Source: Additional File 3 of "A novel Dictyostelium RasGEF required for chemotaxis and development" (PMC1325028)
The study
The authors disrupt the gene rasGEFM, which encodes a putative Ras guanine nucleotide exchange factor, in Dictyostelium discoideum (parental strain AX2; null mutant HSB61) and study growth, development, cAMP signalling and cell movement.

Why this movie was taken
It is one of three micropipette assays; the other two show AX2 and HSB61 cells starved for 5 hours without pulses. Here HSB61 cells were starved in shaken suspension for 10 hours with 20 nM cAMP pulses (every 6 minutes), then plated on glass. The dark tapered object entering from the left is the microcapillary, filled with 1 mM cAMP that diffuses from its tip. Transmitted light DIC, no fluorescent marker, single panel; probably the 100x oil objective. The label reads "ma11 t10 pulsed" ("ma11" is not explained). The printed clock runs from 19:43:34 to 19:53:24, so frames are about 3.7 s apart on average. "96H" and "72H" are probably recorder settings, not cell ages. No scale bar.

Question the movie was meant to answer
How do pulsed mutant cells behave around a cAMP source, in shape, protrusions and movement?

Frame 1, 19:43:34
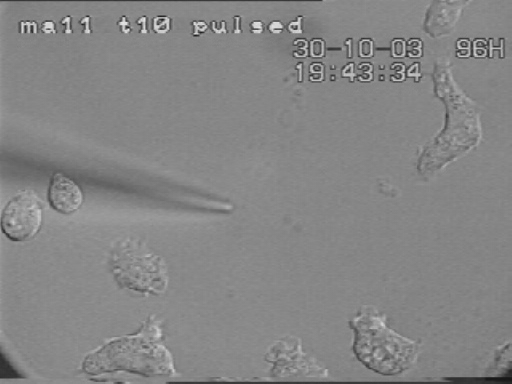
These are starved Dictyostelium amoebae that lack RasGEFM, a putative exchange factor that would switch a Ras protein to its active, GTP-bound form. In wild-type cells, starvation turns on the cAMP relay: the receptor cAR1 senses cAMP, and G proteins and Ras help bias actin assembly toward the source, while myosin II contracts the rear and suppresses side protrusions. Periodic cAMP also drives expression of the aggregation genes, so the 10 hours of artificial pulses may bypass weak signalling by the mutant itself. The capillary now tests whether pulsed cells can read a steep, steady gradient and polarise, extend and crawl along it.

At this moment the cells are well separated and mixed in shape. One is long and bent, with a broader end directed roughly toward the tip, so at least some mutant cells can elongate. Two cells farther from the tip each carry a rough knob, probably an actin-rich pseudopod, on the side facing the capillary. The two beside the shaft are compact and rounded, one with a small bump, while their neighbour is flat and ragged-edged. This suggests uneven polarity, but one frame cannot show movement, or whether these protrusions are responses to cAMP or were already there.

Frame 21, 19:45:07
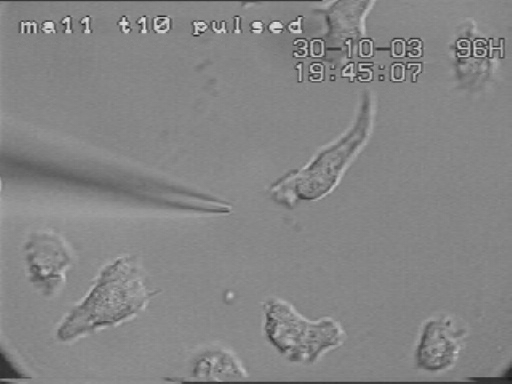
The elongated mutant cell is now crawling toward the cAMP source, confirming that its broad end was the front. Its crawling has closed a little over half of the gap that remained after an early repositioning of the field. The front carries a fresh, ruffled pseudopod, while the rear has thinned into a long tail. This fits actin assembly at the front and probably myosin II contraction behind, so RasGEFM is not essential for polarising in this cell.

The repositioning came in one step within the first six seconds: the whole field shifted relative to the fixed capillary. It alone roughly halved the elongated cell's distance to the tip, changed every cell's position in the gradient and carried the two rounded cells beside the shaft out of view. The flat, ragged cell is now the one nearest the shaft.

Below it, the spiky cell split its front into two lobes, one touching the ragged cell. It then separated and became a wedge with one broad front toward the tip, suggesting that one protrusion won. The knobbed cell responds less cleanly: it keeps its source-facing lobe but grows another to the side and barely advances. Its side protrusions are probably poorly suppressed, perhaps because the gradient is shallower there.

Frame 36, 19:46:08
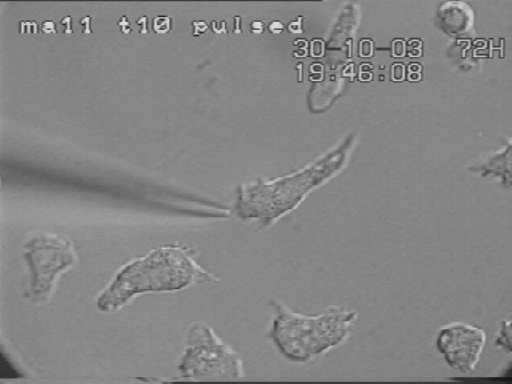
The mutant cells are steering by choosing between competing pseudopods. The wedge-shaped cell's front splits again, so its earlier single front was not a final winner. One lobe points toward the shaft and the other toward the tip; the tip-directed lobe grows while the other is absorbed, and the body bends to follow as the rear is drawn up. Probably slightly stronger cAMP receptor signalling sustains actin assembly in the better-placed lobe.

The leading cell's front barely advances for most of this minute while its tail keeps pulling in, then spreads into a broad, ruffled edge almost at the tip. Extension and rear retraction are therefore not tightly synchronised.

More cells now polarise: one beyond the leader stretches toward the tip behind a smooth front, and the flat, ragged cell beside the shaft becomes a wedge, though it hardly travels. The knobbed cell still keeps two horns and stays in place, so responses remain uneven.

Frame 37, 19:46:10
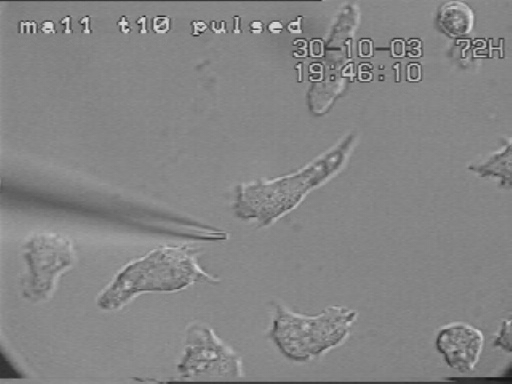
The mutant cells have just had their cAMP gradient redrawn but have not yet responded. In about two seconds the capillary tip is moved sideways, away from the leading cell's front and toward the wedge-shaped cell, while the cells hold their places. The widened gap is therefore not a retreat by the leader.

cAMP should spread across a cell length within a second or so, so the receptors have probably begun to sense the new source. Rebuilding an actin front usually takes several seconds or more, which fits the unchanged outlines: the leader keeps its broad ruffled front and long tail, and the wedge-shaped cell keeps its spiky front and one thin projection.

The move sets up a steering test. The leader's nearest edge is now one corner of its front, and the wedge-shaped cell's is the flank of its front facing the shaft. New pseudopods there would show that these mutant cells follow the current gradient rather than simply persisting in their old direction.

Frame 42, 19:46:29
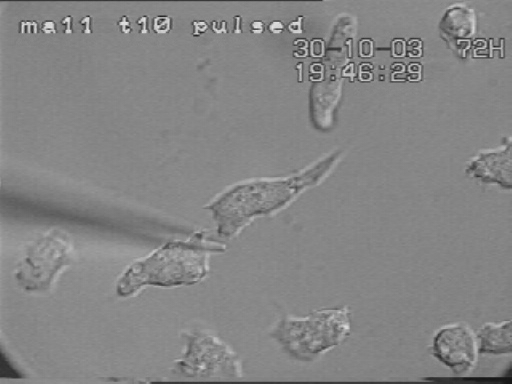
The steering test now has a positive answer: both mutant cells nearest the source build new protrusions toward the relocated tip. The capillary shifts a little farther in the first few seconds, then holds still. The leader at first keeps advancing along its old heading. Only in the last 8 seconds or so does the tip-facing corner of its front grow into a lobe that almost reaches the tip, leaving a spike at the other corner. Its tail draws in meanwhile. It therefore turns by promoting part of an existing front rather than making a new one, probably because stronger receptor signalling there favours actin assembly.

The wedge-shaped cell retracts its thin projection, draws up its rear and pushes a lobe from the shaft-facing flank, though the capillary also moved over it.

The smooth-fronted cell beyond the leader crawls steadily closer. The two-horned cell fills its notch but barely travels, and the cell beside the shaft spreads its far end away from the tip, so responses remain uneven.

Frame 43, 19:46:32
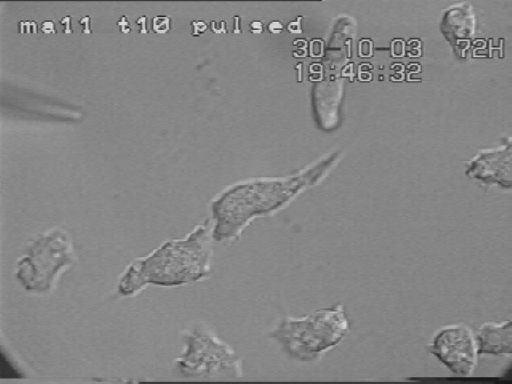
The cAMP source has just been pulled several cell widths away, so the mutant cells face a weaker, shallower gradient from a new direction, and their shapes still mostly reflect the old one. The capillary retreats within about three seconds to the side of the leader's upper front corner. The leader keeps the lobe it built toward the former tip but rounds off the spike at that corner, although the corner now faces the source. This loss probably completes the earlier turn, as the losing protrusion is withdrawn, rather than answering the new gradient.

With the shaft gone, the wedge-shaped cell shows a pointed projection reaching the leader's front, or nearly so. It may be residual growth toward the old tip, and a lasting adhesion cannot be inferred yet.

The smooth-fronted cell edges forward on its old heading. The nearest test of re-orientation is now whether the leader, the wedge-shaped cell and the cell formerly beside the shaft build fronts toward the withdrawn tip.

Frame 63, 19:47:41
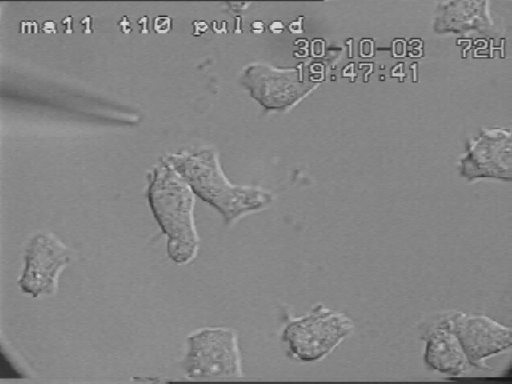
The mutant cells re-orient again, and three now turn toward the same source. The capillary comes partway back within about 10 seconds and then holds still. From about 19:46:49 the leader pushes a new lobe from its source-facing flank while its former front still points toward its neighbour. Over the next 25 seconds or so the new lobe grows and the old front shrinks to a point, bending the cell into a V as its tail shortens. Unlike its earlier turn, this one makes a new front, so its polarity is reversible; probably Ras and PI3K signalling shifts to the better-stimulated membrane.

The wedge-shaped cell turns by splitting its front: a ruffled sheet opens on the sourceward side, several short lobes follow along that flank by 19:47:00, and the one nearest the source wins. The body straightens behind it, its rear rounding into a knob. The smooth-fronted cell first pulls back its old front, then extends a broad one sideways toward the tip.

The two nearest cells separate and then touch again at their fronts, so convergence explains the contact without requiring stable adhesion. Farther out, the two-horned cell loses its horns, rounds up behind a smooth bulge and only begins to spread again, so its polarity collapses for a time. The cell formerly beside the shaft hardly travels.

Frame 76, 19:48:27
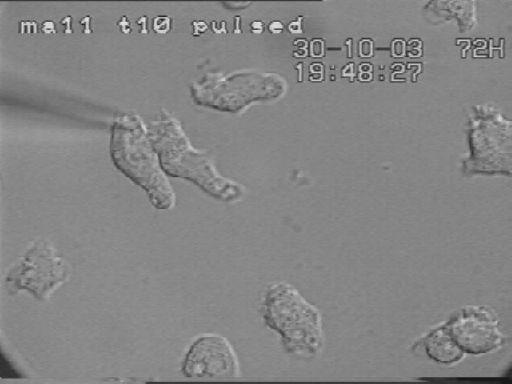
The mutant cells complete their turn and converge on an almost stationary cAMP source. The wedge-shaped cell gets there first: by about 19:48:14 its broad ruffled front leans past the tip toward the shaft, then the tip-facing corner grows while the outer lobe is withdrawn. Its narrowed front now overlaps the tip, although a small late capillary shift may contribute. The whole body follows, its rounded rear drawn up, probably by myosin II.

The leader absorbs the point left by its old front within about 20 seconds and straightens behind the new one, so the reversed polarity is stable. The two cells advance side by side, which shared attraction explains without proving adhesion.

The formerly smooth-fronted cell spreads a thin sheet toward the tip, then ruffles it while pulling in its tail. Below the pair, the cell that had lost its two horns and rounded up spreads again: a ruffled front forms on its source-facing side from about 19:47:48, and it elongates and moves that way. Its weak early response was therefore a passing state, not a fixed inability. The cell formerly beside the shaft keeps reshaping its ragged edges without approaching.

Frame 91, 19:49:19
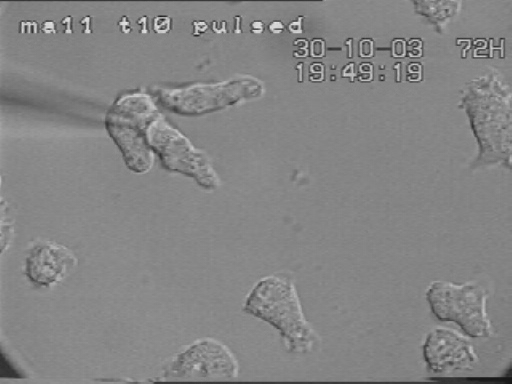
The three nearest mutant cells now gather at the cAMP source, their fronts meeting around the tip. The wedge-shaped cell does not stop there: by 19:48:51 its ruffled front has pushed past the tip, which now overlaps its body. Over the next 20 seconds the spiky edge smooths and curls back toward its neighbours while the rounded rear draws in. With the source against its flank, the cell probably has no clear uphill direction, and its receptors may be near saturation; the glass could also deflect it.

The leader presses its blunt front against this cell, loses its side projections and becomes a smooth spindle. The formerly smooth-fronted cell spreads a two-cornered front, keeps the tip-facing corner, then narrows and slides in to meet the others, so its side protrusions are suppressed. The contacts still do not prove adhesion.

Below them, the more distant cell has become a clear wedge with its broad front toward the source. The cell formerly beside the shaft rounds up with little net approach.

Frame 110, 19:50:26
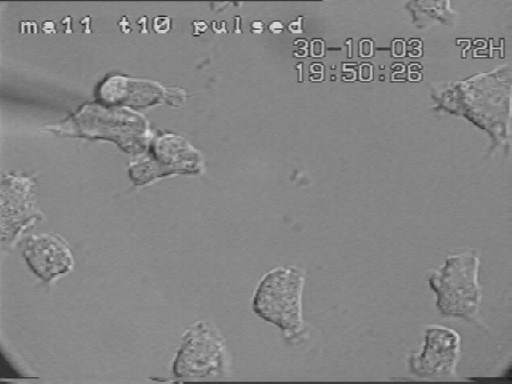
The mutant cells at the source keep making new fronts, but crowding and the cAMP tip inside the group now complicate steering. The curled, formerly wedge-shaped cell shortens for about 20 seconds, then by 19:49:55 breaks out a spiky front from its shaft-facing side. This front runs along the capillary past the tip, narrowing to a point by 19:50:17 as the old rear shrinks to a rounded bulge. Any receptor saturation therefore did not block repolarisation; residual cAMP beside the shaft or contact with the glass could guide the front.

The formerly smooth-fronted cell slides in beside it, then shortens behind a rounded front and thin tail, probably slowed by crowding. The leader, blocked by its neighbour, pushes a spiky side lobe around it from about 19:50:00. This may be a detour or poor side suppression.

Farther out, a large ragged cell forms a narrow, source-facing projection, while the distant wedge barely advances. Below the ragged cell, one of two touching compact cells builds a ruffled front and crawls clear of its partner behind a thin tail, only partly toward the tip. The cell formerly beside the shaft meets one entering the field, still without clear chemotaxis.

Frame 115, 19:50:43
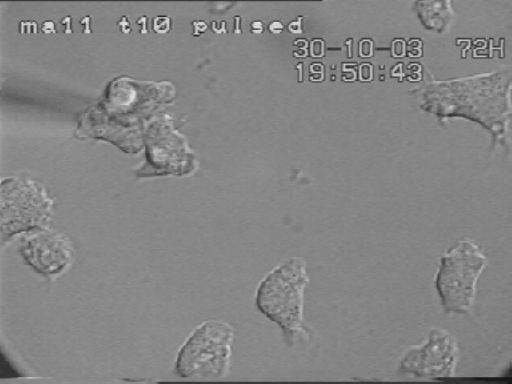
The mutant cells packed around the cAMP source now switch between competing fronts, and the changes suggest steering rather than random protrusion. The curled cell abandons the point it had pushed along the shaft: within about 10 seconds it blunts to a knob and then draws back, while the cell's capillary-facing side spreads beneath the tip and against its neighbour. Overshooting is therefore reversible, probably because receptor signalling weakens in the part that has passed the source.

The leader makes a similar choice. A ruffled lobe opens on its source-facing side by 19:50:30 and fills the gap between its two neighbours, while the side lobe thins to a spike. This favours the side lobe having been a failed detour, later suppressed, over a lasting loss of side control. The third cell stays against the group, its thin tail shortening behind a rounded, probably thick front.

Farther out, the large ragged cell extends its source-facing end slightly. The cell formerly beside the shaft stays put as its larger neighbour spreads against it, again without clear chemotaxis.

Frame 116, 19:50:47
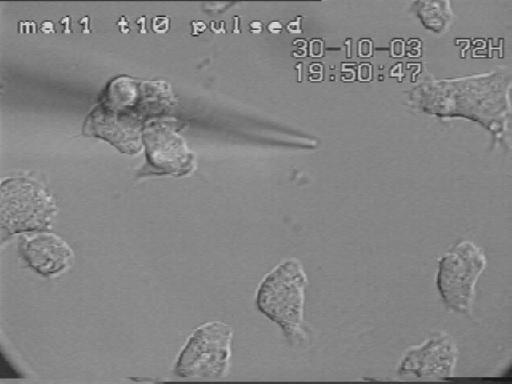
The mutant cells have just had their cAMP source carried past them and have barely begun to respond. In about four seconds the capillary swings across the group and its tip comes to lie in open space, roughly two cell widths beyond it. For the gathered cells, the strongest cAMP should now come from what was their far side.

The group stays put, so shaft contact has not visibly dragged it away. The curled cell draws in its old shaft-side end slightly, continuing its earlier withdrawal. A rough edge lies beside the formerly smooth-fronted cell's rear knob, on the side facing the new source; it most likely belongs to the curled cell, whose body was already spreading there, so it need not be a response. The shaft crossing beneath blurs the outlines. The leader keeps its ruffled lobe between its neighbours, with its old side lobe reduced to a thin spike at the rear.

The large ragged cell pushes its narrow end into a broader lobe. That growth began earlier, so it need not be a response to the move, though this cell now lies among the nearest. The next test is whether the gathered cells build fronts on the side that now faces the source.

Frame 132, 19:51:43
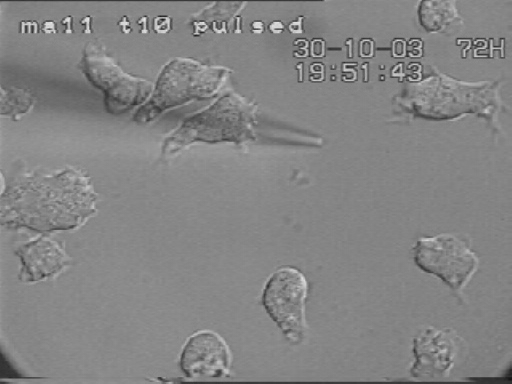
Two of the three gathered mutant cells now re-form their fronts toward the moved cAMP source. The leader, recognisable by the spike left at its rear, pushes a small flap from its shaft-facing corner by 19:50:58, and by 19:51:25 this is a broad ruffled front spreading along the capillary while the rear thins. The curled cell reverses most completely: the rough edge on its source-facing side becomes a spiky front, the body stretches behind it, and the end that had run along the shaft becomes the rear. Its front then narrows and bends toward the tip. Both probably assemble actin where receptor signalling is now strongest.

The formerly smooth-fronted cell does not turn. Its front already faced the other way; a smooth lobe swells from it at about 19:51:00, then from about 19:51:25 a second projection beside that lobe outgrows it. Both point away from the tip, and the old knob stays its rear. An established front that persists, or neighbours blocking the route back, could explain this.

Farther out, the large ragged cell only edges toward the source before stalling, its far end trailing thin threads. The compact cell below it swings its front from its old heading tipward. The large cell at the opposite field edge also spreads inward, but its small neighbour stays put.

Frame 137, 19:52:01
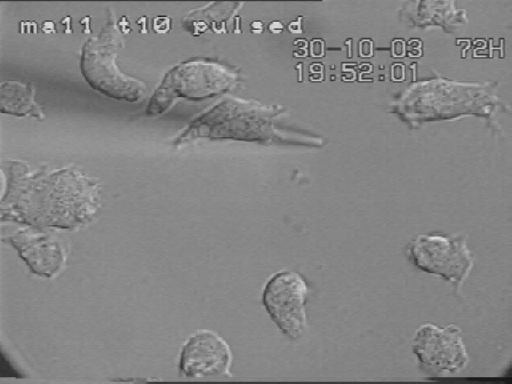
The mutant cells that turned toward the moved source now differ in how well they sustain their fronts. The leader crawls steadily along the capillary: its broad, ruffled front advances about a fifth of a cell length toward the tip and narrows, keeping a spike at its outer corner. Its rear follows more slowly, so the cell stretches into a wedge, probably with actin assembly outpacing myosin II-driven retraction.

The curled cell, now stretched out beside it, extends its tipward point until about 19:51:50, then replaces it with a blunt, finely spiked edge. Its rear draws forward but the front gains little, perhaps hindered by its neighbour.

The formerly smooth-fronted cell keeps lengthening away from the tip. Its losing smooth lobe is absorbed and its rear tapers, so this is a sustained polarity, not a brief side protrusion. A gap opens between it and the curled cell, arguing against firm adhesion there.

Farther out, the large ragged cell stalls, the compact cell below it stops and its front bulges into a smooth dome, and the distant wedge draws in its tail without advancing its front.

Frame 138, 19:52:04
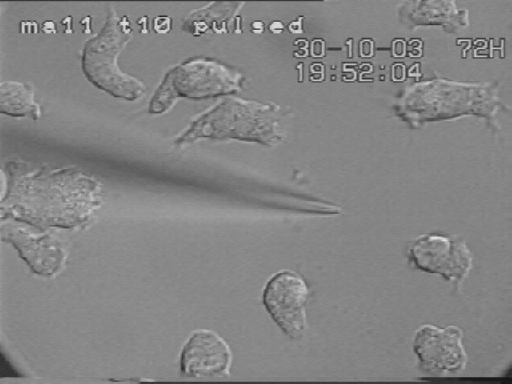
The mutant cells face another abruptly redrawn cAMP gradient, and none has visibly re-oriented yet. In about three seconds the capillary tip swings away from the gathered cells into open space, closer to the distant wedge and the compact cell below the large ragged one. The cells stay in place, so the wider gap ahead of the leader is not a retreat, and its front again shows no lasting attachment to the shaft.

With the shaft gone, the leader shows a broad, finely spiked front still facing its old heading; its nearest part to the new source is one front corner. The formerly curled cell and the one extending away keep their polarity. The compact cell rounds off a corner on its far side, probably finishing an earlier withdrawal.

The distant wedge's broad end already faces the new tip, so a steeper gradient could simply make it advance. The leader must turn, probably by promoting its nearest corner.

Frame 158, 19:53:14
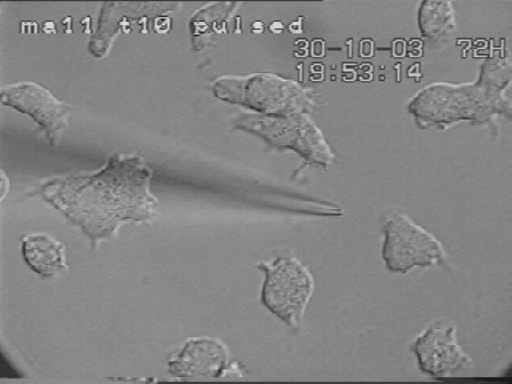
The mutant cells around the relocated cAMP source re-polarise toward it, and the leader passes the test I set: it turns by promoting the tip-side part of its existing front. Its broad front stays flat on the old heading until about 19:52:29. A spike then grows from the corner facing the shaft and a lobe forms beside it, nearer the tip's direction; the lobe outgrows the spike and by 19:53:14 dominates as a narrow front, while the rear is drawn in. The formerly curled cell first slides a pointed front along the leader's side, then rebuilds a finely spiked one and straightens, so its earlier stall was temporary.

The compact cell changes most in shape. It sends a point toward the source by 19:52:29, broadens it into a front and becomes a wedge with a thin tail. It had faced the previous tip before rounding up, so its compact shape was a pause between polarised states. The distant wedge ruffles its front but gains only modestly, weakening my expectation of a simple advance.

The large cell near the field edge crawls tipward behind several competing lobes, as its small neighbour rounds up. A cell entering beyond the shaft forms a ruffled, roughly tipward front and elongates. The large ragged cell makes no progress, and the cell heading away keeps going, so responses remain uneven.

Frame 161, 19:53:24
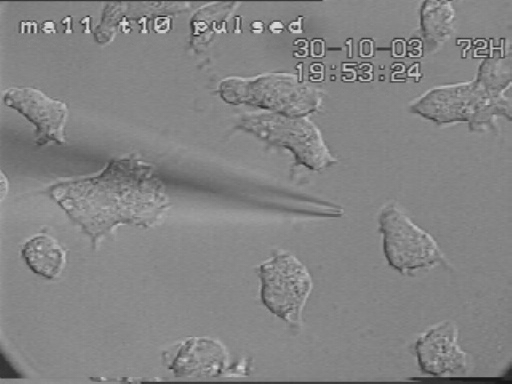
The mutant cells are consolidating the fronts they built toward the now-stationary cAMP source, mostly by withdrawing competing protrusions rather than gaining ground. The formerly compact cell narrows and lengthens its front over these 10 seconds, while its broad rear corner rounds in, sharpening its polarity. The distant wedge absorbs its side spike, and the formerly curled cell's bristled edge smooths as its rear is squeezed into a knob and moves forward. This probably reflects actin assembly concentrating where receptor signalling is strongest, with myosin II contracting the rear.

The leader's front barely advances and keeps an outer spike and a side projection, so side suppression is incomplete. The large cell near the field edge spreads its leading side tipward and draws in its rear, and the newly entered cell beyond the shaft keeps a spiky front. The large ragged cell only sharpens its blunt end.

As the recording ends, these pulsed cells can clearly polarise and re-orient without RasGEFM, though unevenly; whether they match wild type cannot be judged here.

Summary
Starved Dictyostelium amoebae read cAMP through surface receptors. In known models, G proteins and Ras bias actin assembly toward the source, while myosin II retracts the rear. Here the RasGEFM-null cells began with mixed shapes (19:43:34). By 19:45:07 an elongated cell, the leader, was crawling toward the capillary, and by 19:46:08 another was steering by selecting between split pseudopods. After the tip moved at 19:46:10, the two nearest cells re-aimed within about 20 seconds. After a larger withdrawal at 19:46:32, three turned, the leader by building a new front from its flank (19:47:41), while a two-horned cell rounded up and then crawled sourceward. The nearest three gathered at the source by 19:49:19, where crowding and overshoot complicated steering. When the tip crossed the group at 19:50:47, the leader and the curled cell re-formed fronts toward it, while the formerly smooth-fronted cell kept heading away (19:51:43). After the last move at 19:52:04, several cells re-polarised, including one that had rounded up, and consolidated their fronts by 19:53:24. A few cells barely travelled.

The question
Pulsed mutant cells near the source elongate, extend what are probably actin-rich fronts toward cAMP, draw in their rears and re-orient repeatedly when it moves. The movie answers this clearly for the responsive cells. The polarised pair at 19:46:29, the gathering at 19:49:19 and the tipward fronts at 19:51:43 and 19:53:24 show it best. Responses are uneven: some cells stay compact or ragged, keep side protrusions or hardly move. RasGEFM is therefore not essential for chemotaxis after pulsing. The companion movie of unpulsed mutant cells supports a rescue: those cells stay mostly ragged and multi-lobed, often touch, and do not gather at the tip in about nine minutes. The label there reads t8, so starvation time differs as well as pulsing. Unpulsed wild-type cells in the third movie are more elongated, but normal efficiency needs equally pulsed wild-type cells.

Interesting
First, one cell, the leader, turns in two ways: by promoting part of its existing front (19:46:29, 19:53:14) and by building a new front on its flank (19:47:41). In other work, cells already heading up a gradient split existing pseudopods while cells pointing elsewhere make new ones, and new ones need steeper gradients (PMC2729408). Here the new front came after the source moved far away, so the source's direction relative to the front may matter more than steepness. I am confident in both modes, but not in the cause. Measured tip jumps with Ras-GTP and F-actin reporters, in mutant and wild type, would test it.

Second, responsiveness varies between cells and over time. The two-horned cell rounded up near 19:47 and later became a tipward wedge; a compact cell faced one tip (19:51:43), rounded up, then polarised toward the next (19:52:29 to 19:53:14). Uneven development, cell size, nuclear number, local cAMP or spontaneous pauses could explain this. The variation is clear, its cause unknown. A cAR1 reporter, nuclear staining and a calibrated gradient would help.

Third, the gathered cell that heads away keeps the rear it already had and extends from its old front side (19:51:00 onward), so it fails to reverse rather than choosing a wrong direction. Directional memory is known in Dictyostelium (PMC7877599); contact with neighbours could also block the turn. One cell makes this weak evidence. Repeating the same tip move on isolated and touching cells would separate these.

